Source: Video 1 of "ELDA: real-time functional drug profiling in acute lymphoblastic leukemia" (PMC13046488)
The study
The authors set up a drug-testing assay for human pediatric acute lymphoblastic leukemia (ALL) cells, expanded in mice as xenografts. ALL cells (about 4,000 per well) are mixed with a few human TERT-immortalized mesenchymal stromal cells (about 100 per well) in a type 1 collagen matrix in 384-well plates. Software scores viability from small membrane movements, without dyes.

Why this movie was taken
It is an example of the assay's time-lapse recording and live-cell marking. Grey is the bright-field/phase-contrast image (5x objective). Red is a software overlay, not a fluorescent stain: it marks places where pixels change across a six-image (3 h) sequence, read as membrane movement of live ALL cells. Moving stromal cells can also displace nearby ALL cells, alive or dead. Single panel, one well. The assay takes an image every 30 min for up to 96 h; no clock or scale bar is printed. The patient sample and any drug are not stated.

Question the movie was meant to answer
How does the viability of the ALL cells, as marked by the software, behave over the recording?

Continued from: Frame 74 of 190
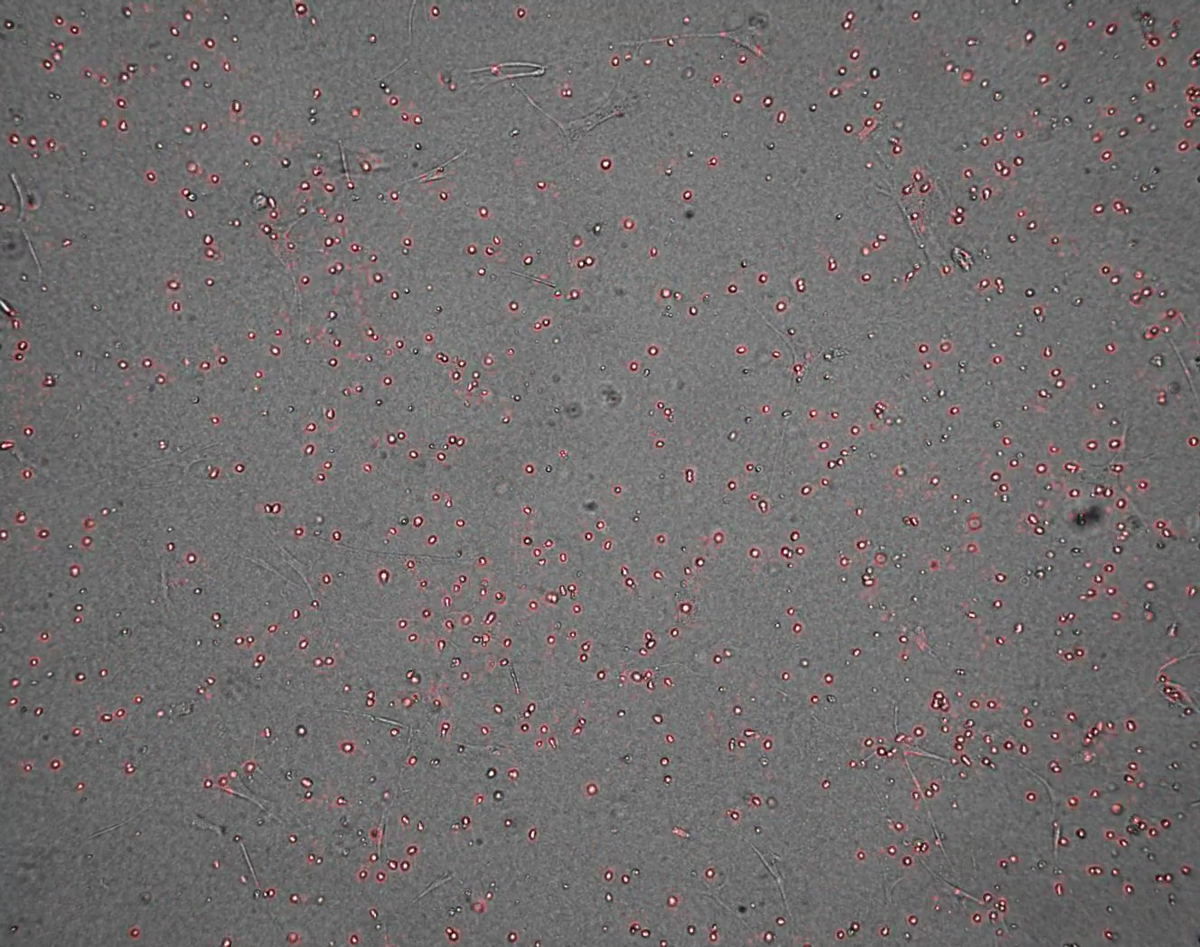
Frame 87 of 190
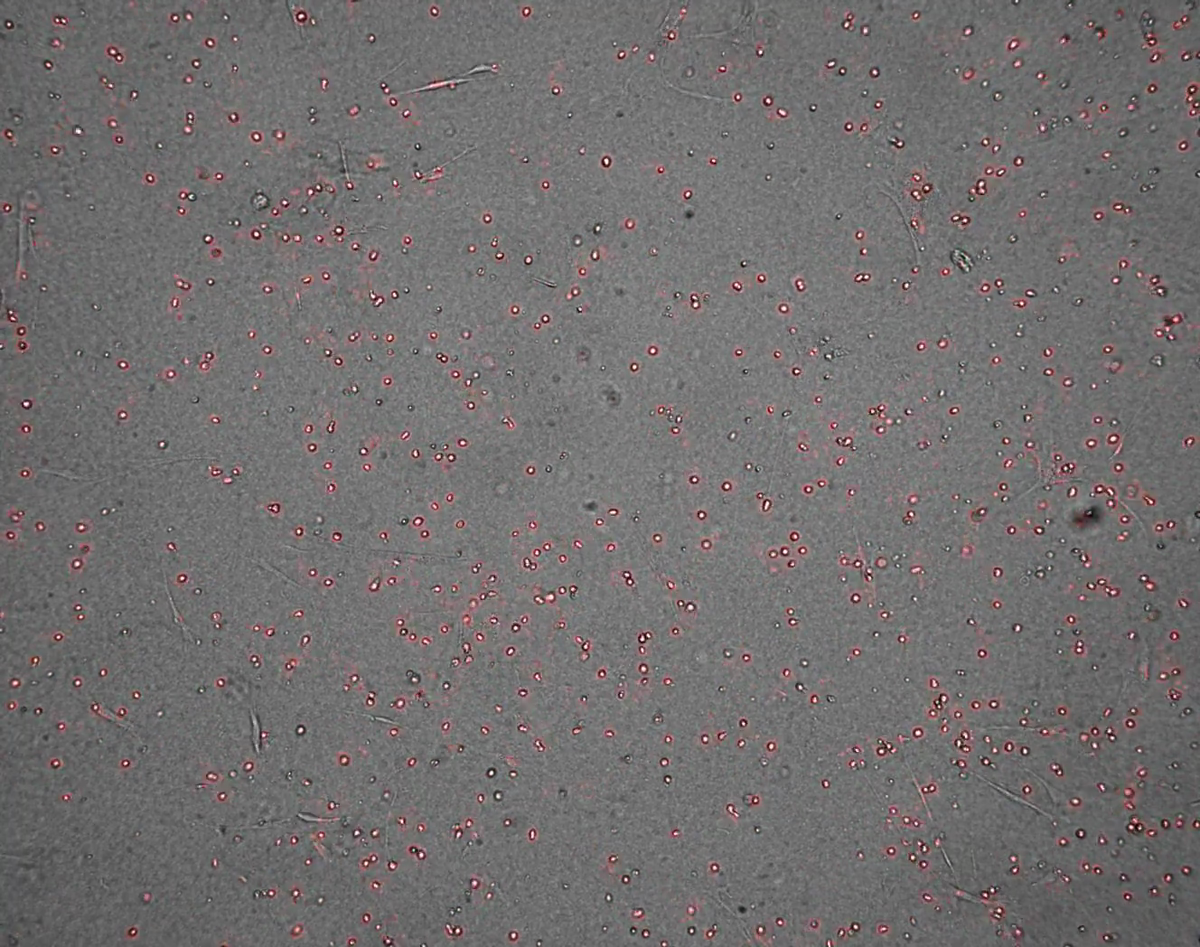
The leukemia cells stay viable to about 43 h (at 30 min per frame): most blasts, including isolated ones, keep the movement mark, with no clear rise in unmarked bodies or sign of growth. Several unmarked and rough bodies hold their positions while nearby marked blasts rearrange. They are probably dead cells or remnants, and their stillness makes whole-gel creep, which I raised earlier, a poor explanation for the regrouping. Blast motility or local stromal pulling fits better.

The stromal cells keep crawling. Within the lower-right cluster, the forked cell loses its form over the first few hours, then a long oblique spindle appears just below, perhaps the same cell repolarized. The blasts there spread out but stay marked. On the right flank, a branched cell extends in among blasts, and its arms carry the mark. Near the upper edge, a compact cell stretches into a spindle whose marked process reaches a few blasts, probably actin-driven protrusion along collagen.

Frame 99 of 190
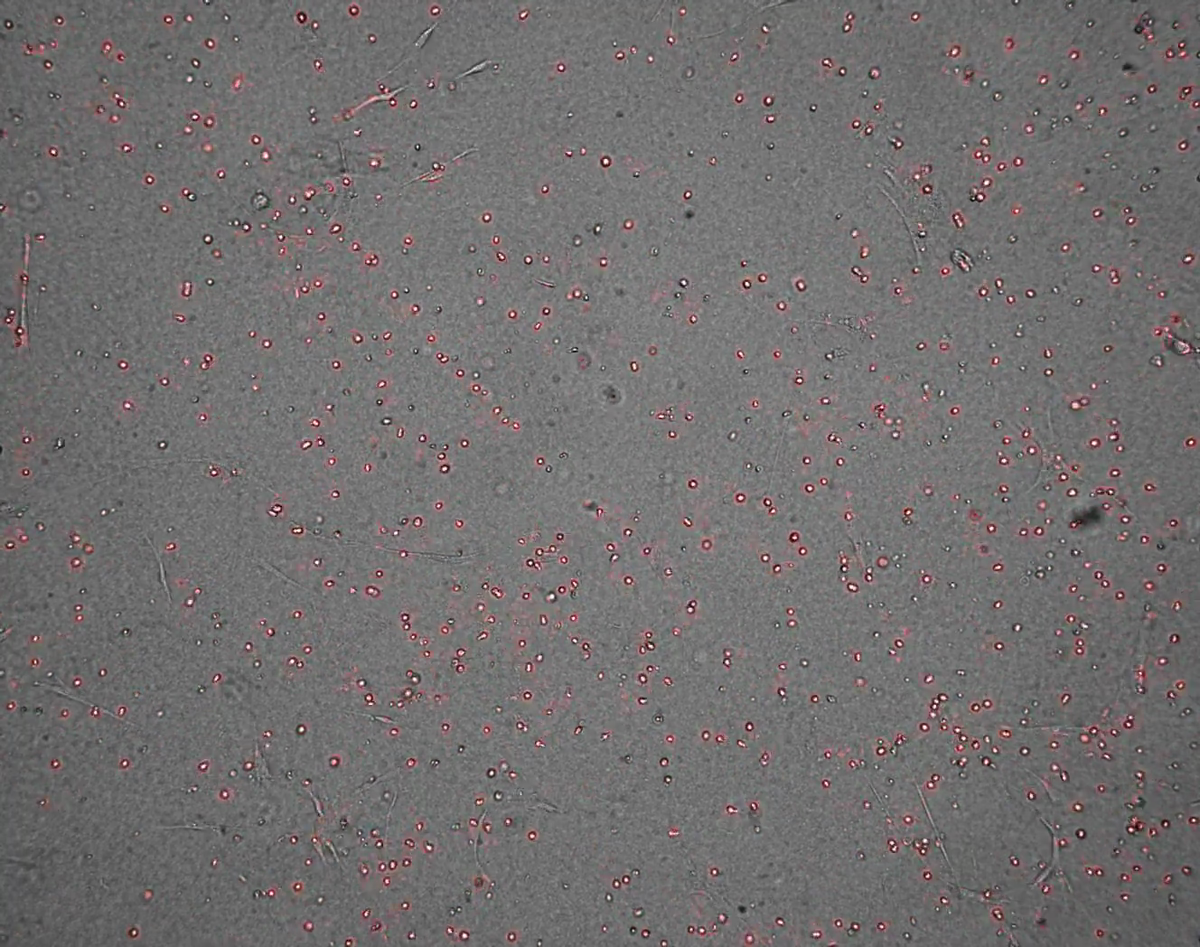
The leukemia cells stay viable to about 49 h (at 30 min per frame). Most blasts, including isolated ones, still carry the movement mark as they change neighbours, with no clear rise in unmarked bodies and no traceable division.

The stromal cells show the larger changes. Near the upper edge, the spindle thins midway and parts into two bodies over several hours; one becomes marked and drifts away while a third cell appears beside them. With no rounding seen, my single "stretched" cell was probably two cells end to end, though division is not excluded. At the left edge, a stromal cell advances lengthwise and becomes marked along its body, reaching a few blasts, as expected for actomyosin-driven crawling along collagen.

On the right flank, the curved process near the branched cell disappears and the marks on its arms fade, yet nearby blasts remain marked. Their movement is therefore unlikely to be wholly passive. Below, the oblique spindle gives way to a forked cell farther down, probably the same one repolarized.

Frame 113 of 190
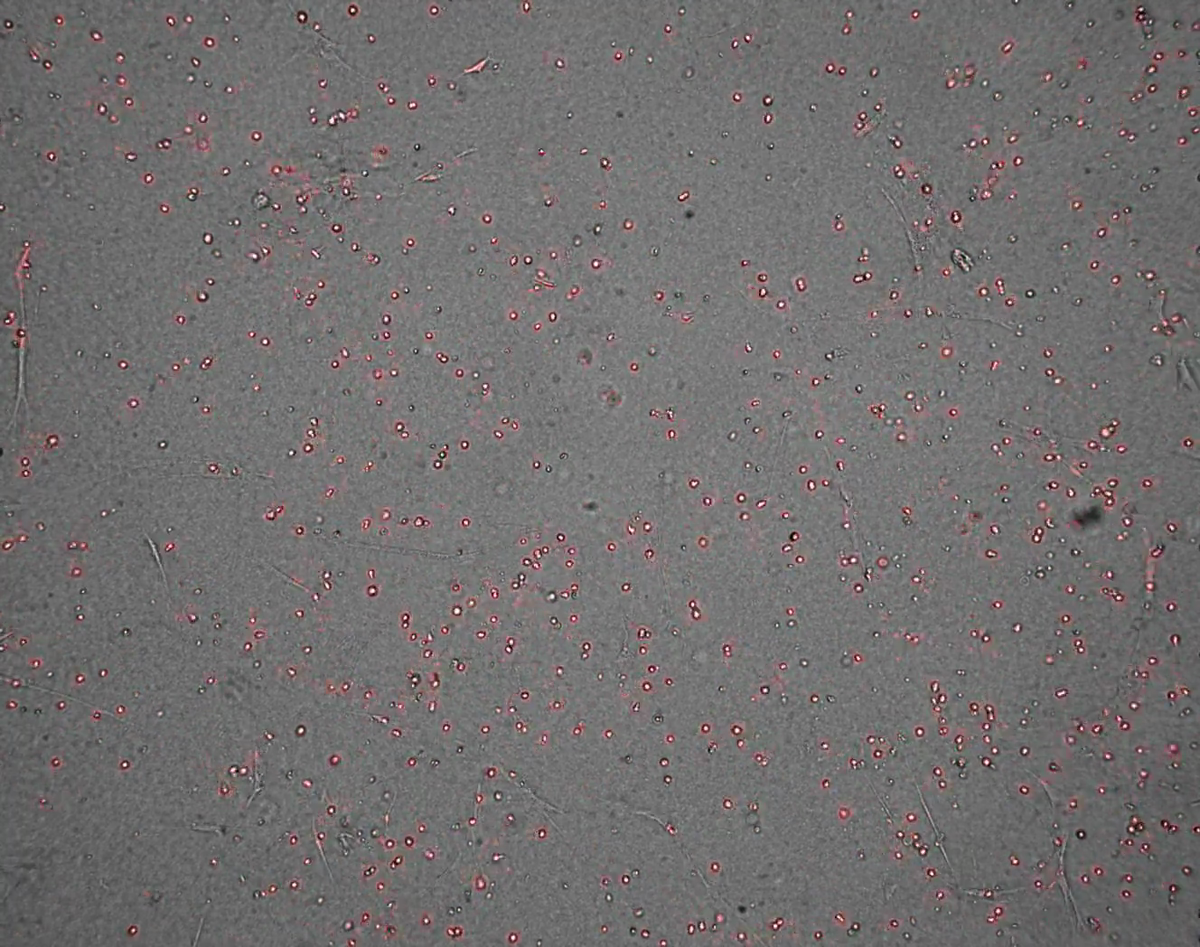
Most leukemia cells stay viable to about 56 h (at 30 min per frame): about 72% of round bodies carry the movement mark, a further slight fall. Left of centre, a diagonal row of blasts loosens within about 4 h, yet its members stay marked. No stromal cell is visible moving among them, so the blasts are probably crawling or jostling through the gel under their own power, although pull through the collagen remains possible.

The stroma is proliferating. At the right edge, a stromal cell draws in its processes, stays a smooth, round body for about 2 h, and splits into two rounded halves at about 52 h. Within about 3 h more these flatten, leaving a curved, marked cell among blasts and a broader one below. Rounding, cleavage and re-spreading in that order are what mitosis in an adherent cell looks like, so retraction alone is unlikely.

Near the upper edge, the marked spindle persists for hours, shortens from both ends into a compact body by about 55.5 h, and then appears as two bright bodies side by side, probably another division. At the left edge, the crawling cell keeps lengthening and forks at its lower end.

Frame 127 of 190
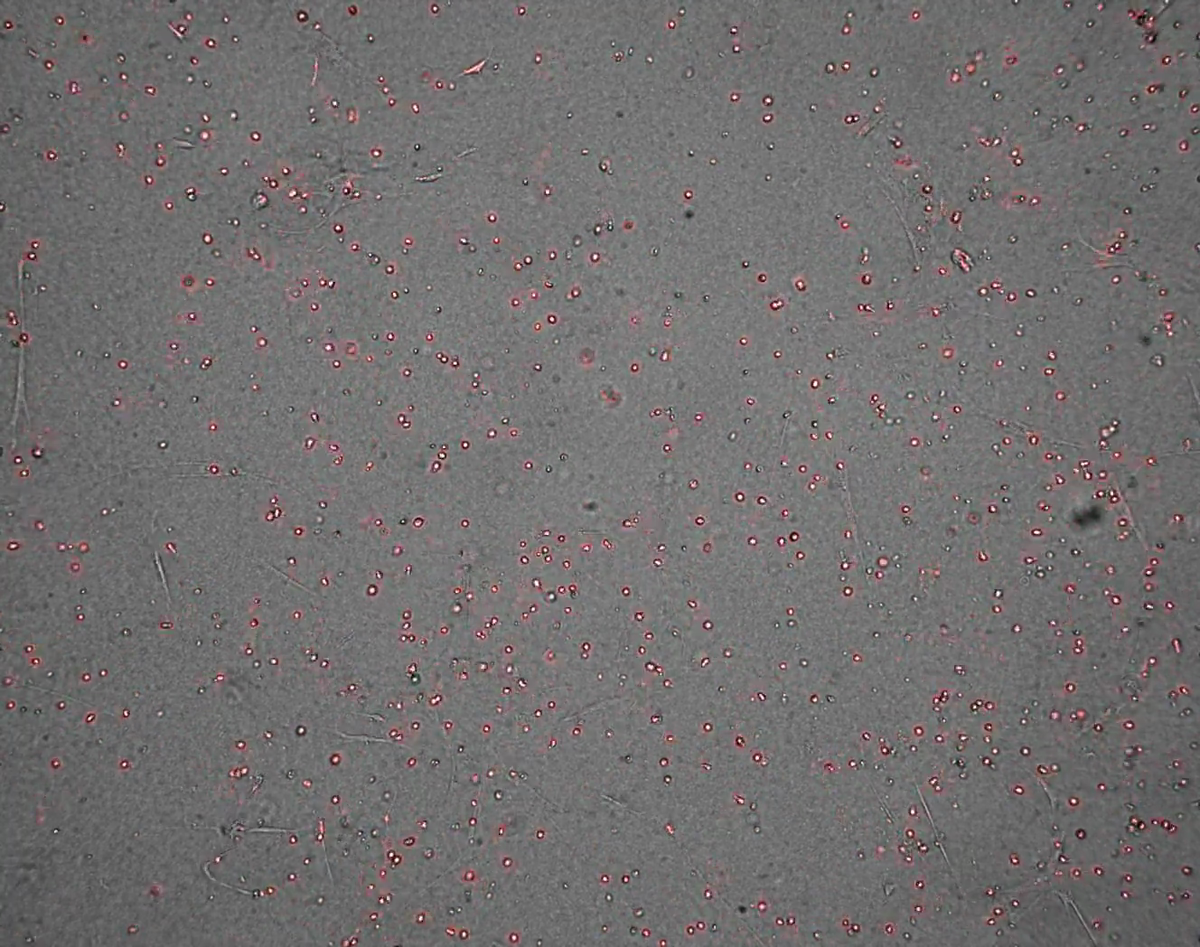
Most leukemia cells remain viable at about 63 h (at 30 min per frame), including isolated blasts that keep rearranging around the centre. The slow loss continues: about 70% of round bodies carry the movement mark, and unmarked ones are now nearly twice as common as in the first 20 h. Unmarked bodies mostly hold their places for hours while marked ones wander, which fits death or deep quiescence better than a brief pause. Blast growth is not evident.

Near the upper edge, the two compact bodies elongate and crawl apart within about 3 h, one up and away, the other toward the left. Two separate motile cells from one spindle make a stromal division there almost certain.

The long cell at the left edge loses the mark along its body yet stays spread in place, so it has probably paused with its adhesions intact. Blasts beside it remain marked, which again argues that their movement is not purely passive. At lower left, a curved process now arcs toward a few blasts. On the right flank, the upright marked cell first bows, and a straight oblique spindle later lies there, probably the same cell re-extended along collagen. Above it, a branched, marked cell appears among blasts.

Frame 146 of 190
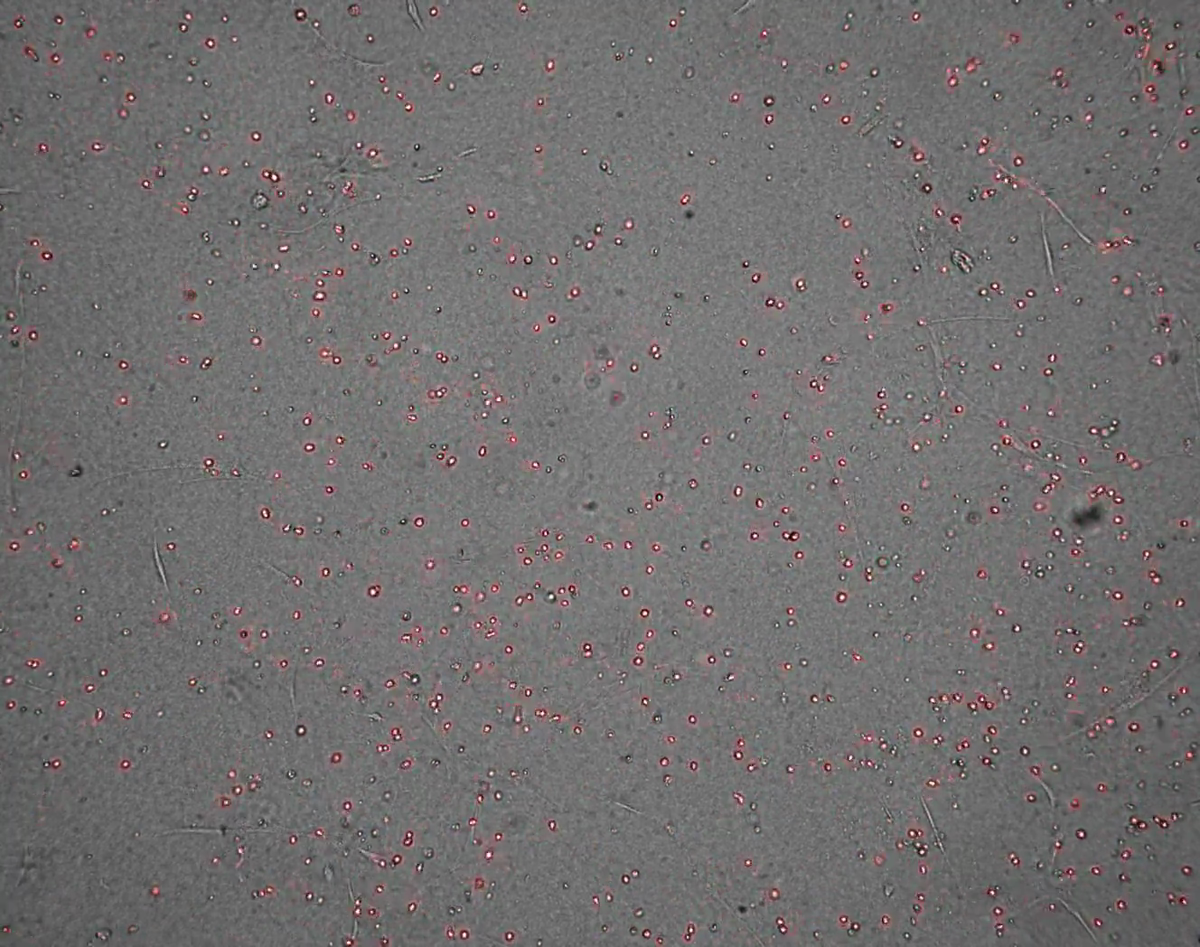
Most leukemia cells remain viable at about 72 h (at 30 min per frame), with isolated blasts still marked and changing neighbours, but they keep dropping out one by one: about two-thirds of round bodies now carry the movement mark. There is no sudden wave of loss and no traceable blast division. Near the centre, a few blurred bodies shift among themselves and some lose their mark. They may be blasts drifting out of focus, so this is not firm evidence of death.

The stroma stays motile. On the upper right flank, the branched, marked cell becomes a spindle within about 3 h, then lengthens up and inward to reach a row of blasts; a second spindle later appears beside it. This fits polarized crawling along collagen. Left of centre, an upright spindle emerges among marked blasts, then fades within hours, probably passing through the focal plane; blasts there stay marked afterwards. At the left edge, the long cell thins but its lower end reaches farther, so its earlier loss of mark was a pause, not death. At the lower-left margin, a stromal cell rounds for about an hour, turns two-lobed and then fades from view, possibly another division.

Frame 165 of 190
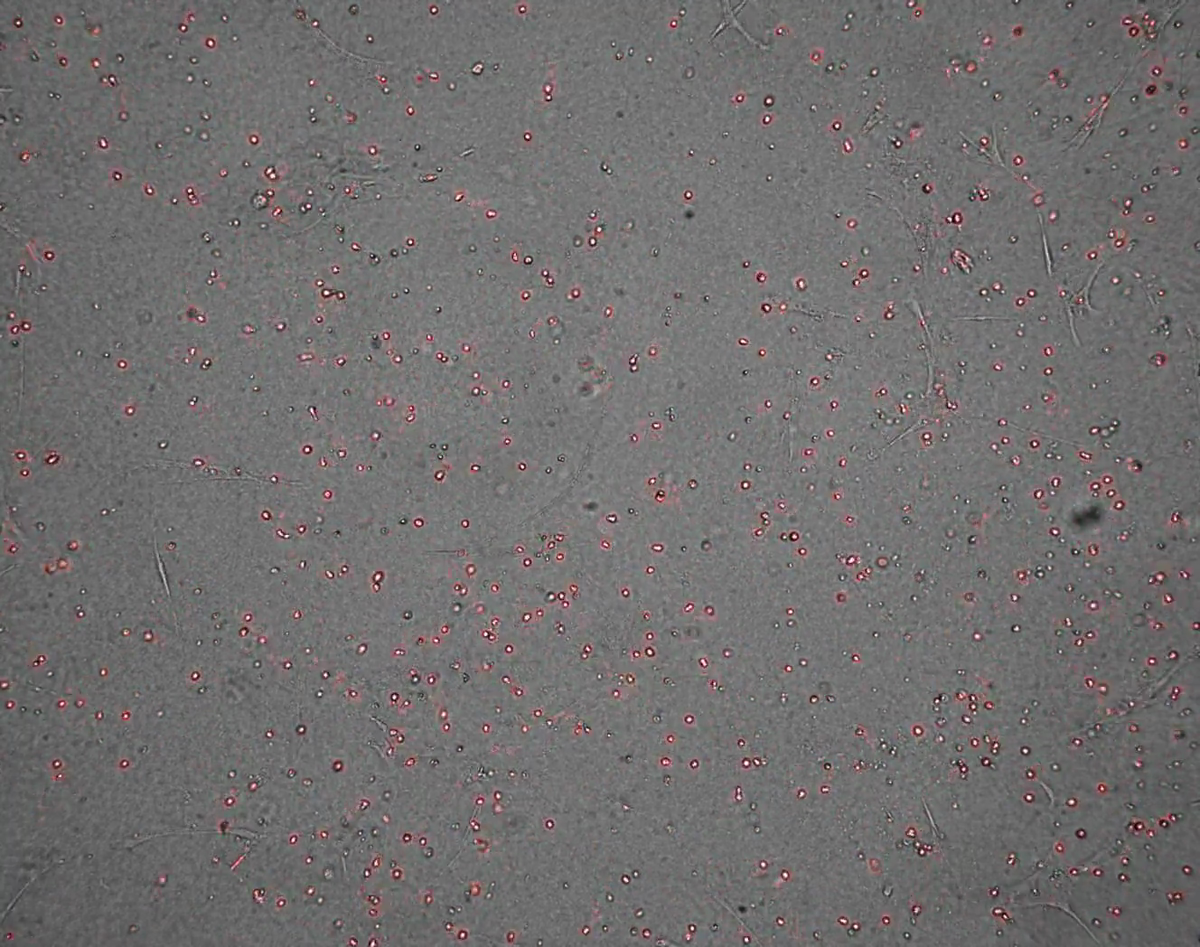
Just under two-thirds of the round bodies still carry the movement mark at about 82 h (at 30 min per frame), so most leukemia cells remain viable, though a little fewer than before and still without a sudden wave of loss or a traceable blast division. Left of centre, a loose group spreads apart while most members stay marked, and the row in the lower-right cluster breaks into a looser patch. This late regrouping suggests that these blasts still power their cortical actin.

The blurred bodies near the centre lose and regain the mark as they shift, so the loss I noted earlier was not lasting; they are probably live cells out of focus.

The stroma also stays active. On the right flank, an upright spindle becomes distinct among blasts within about 5 h. Above it, the long marked cell shortens and loses much of its mark, while a forked cell appears nearby, perhaps its retracted rear or a neighbour re-spreading. At lower right, a narrow cell becomes broad and branched, probably forming new collagen adhesions.

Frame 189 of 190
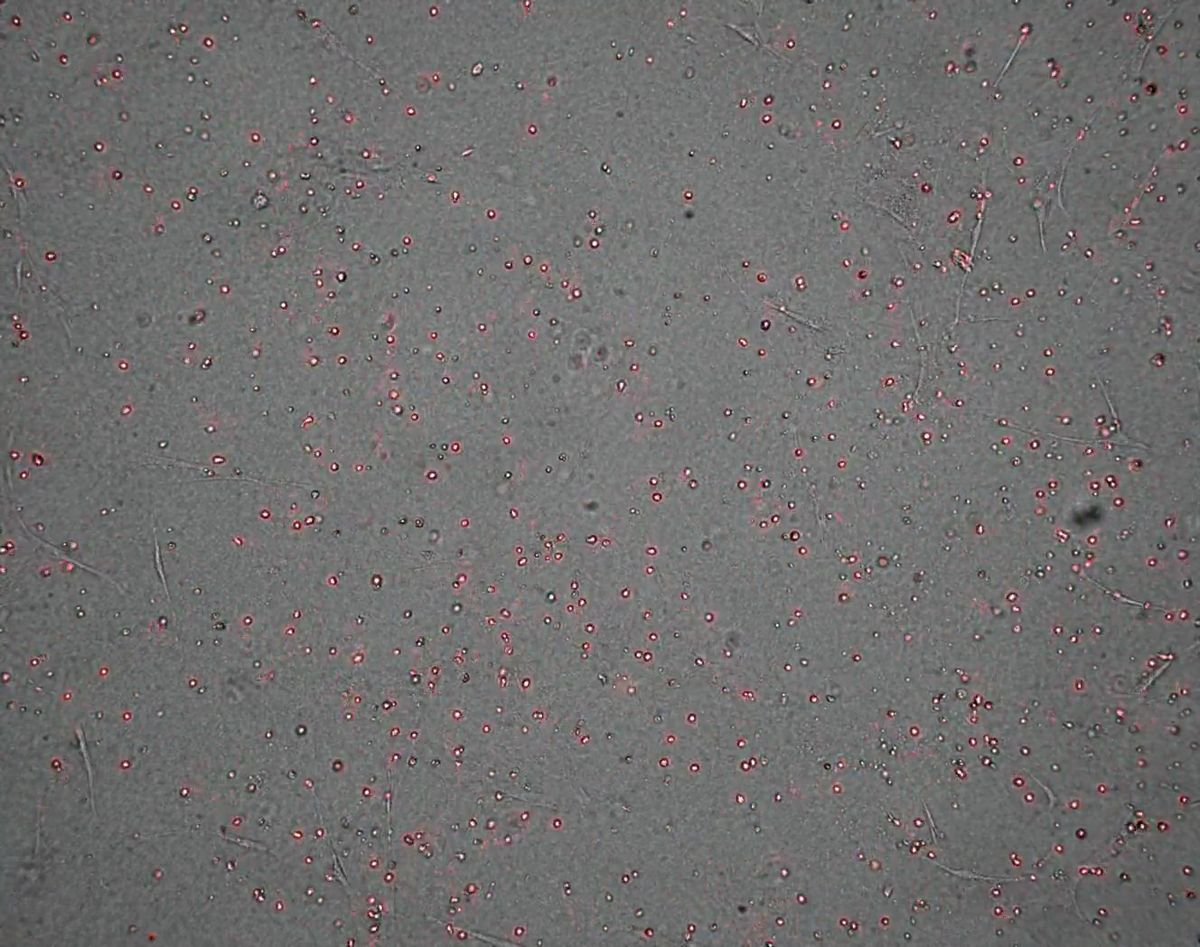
A reduced majority of the leukemia cells is still viable at about 94 h (at 30 min per frame), almost the full assay. The share of round bodies carrying the movement mark drops from about 62% to 55-58% over this stretch, and fewer round bodies are in view than at the start. Some blasts have therefore died or gone quiet, and others may have shrunk or left the focal plane. Marks are thinnest toward the upper and right sides and densest around and below the centre. I see no clear growth or traceable blast division, so leukemia-cell proliferation is not visibly replacing the loss.

The blurred bodies near the centre spread apart in the last few hours; some lose their mark while at least one keeps it, so this does not establish death.

The stroma keeps crawling. On the right flank, the upright spindle thins while a steep, partly marked one appears above it by about 90 h, either the same cell repolarized or a neighbour. At lower right, the broad, branched cell gives way to a spindle, probably by releasing its side adhesions. At lower left, a spindle with a marked tip appears, consistent with actin-driven protrusion.

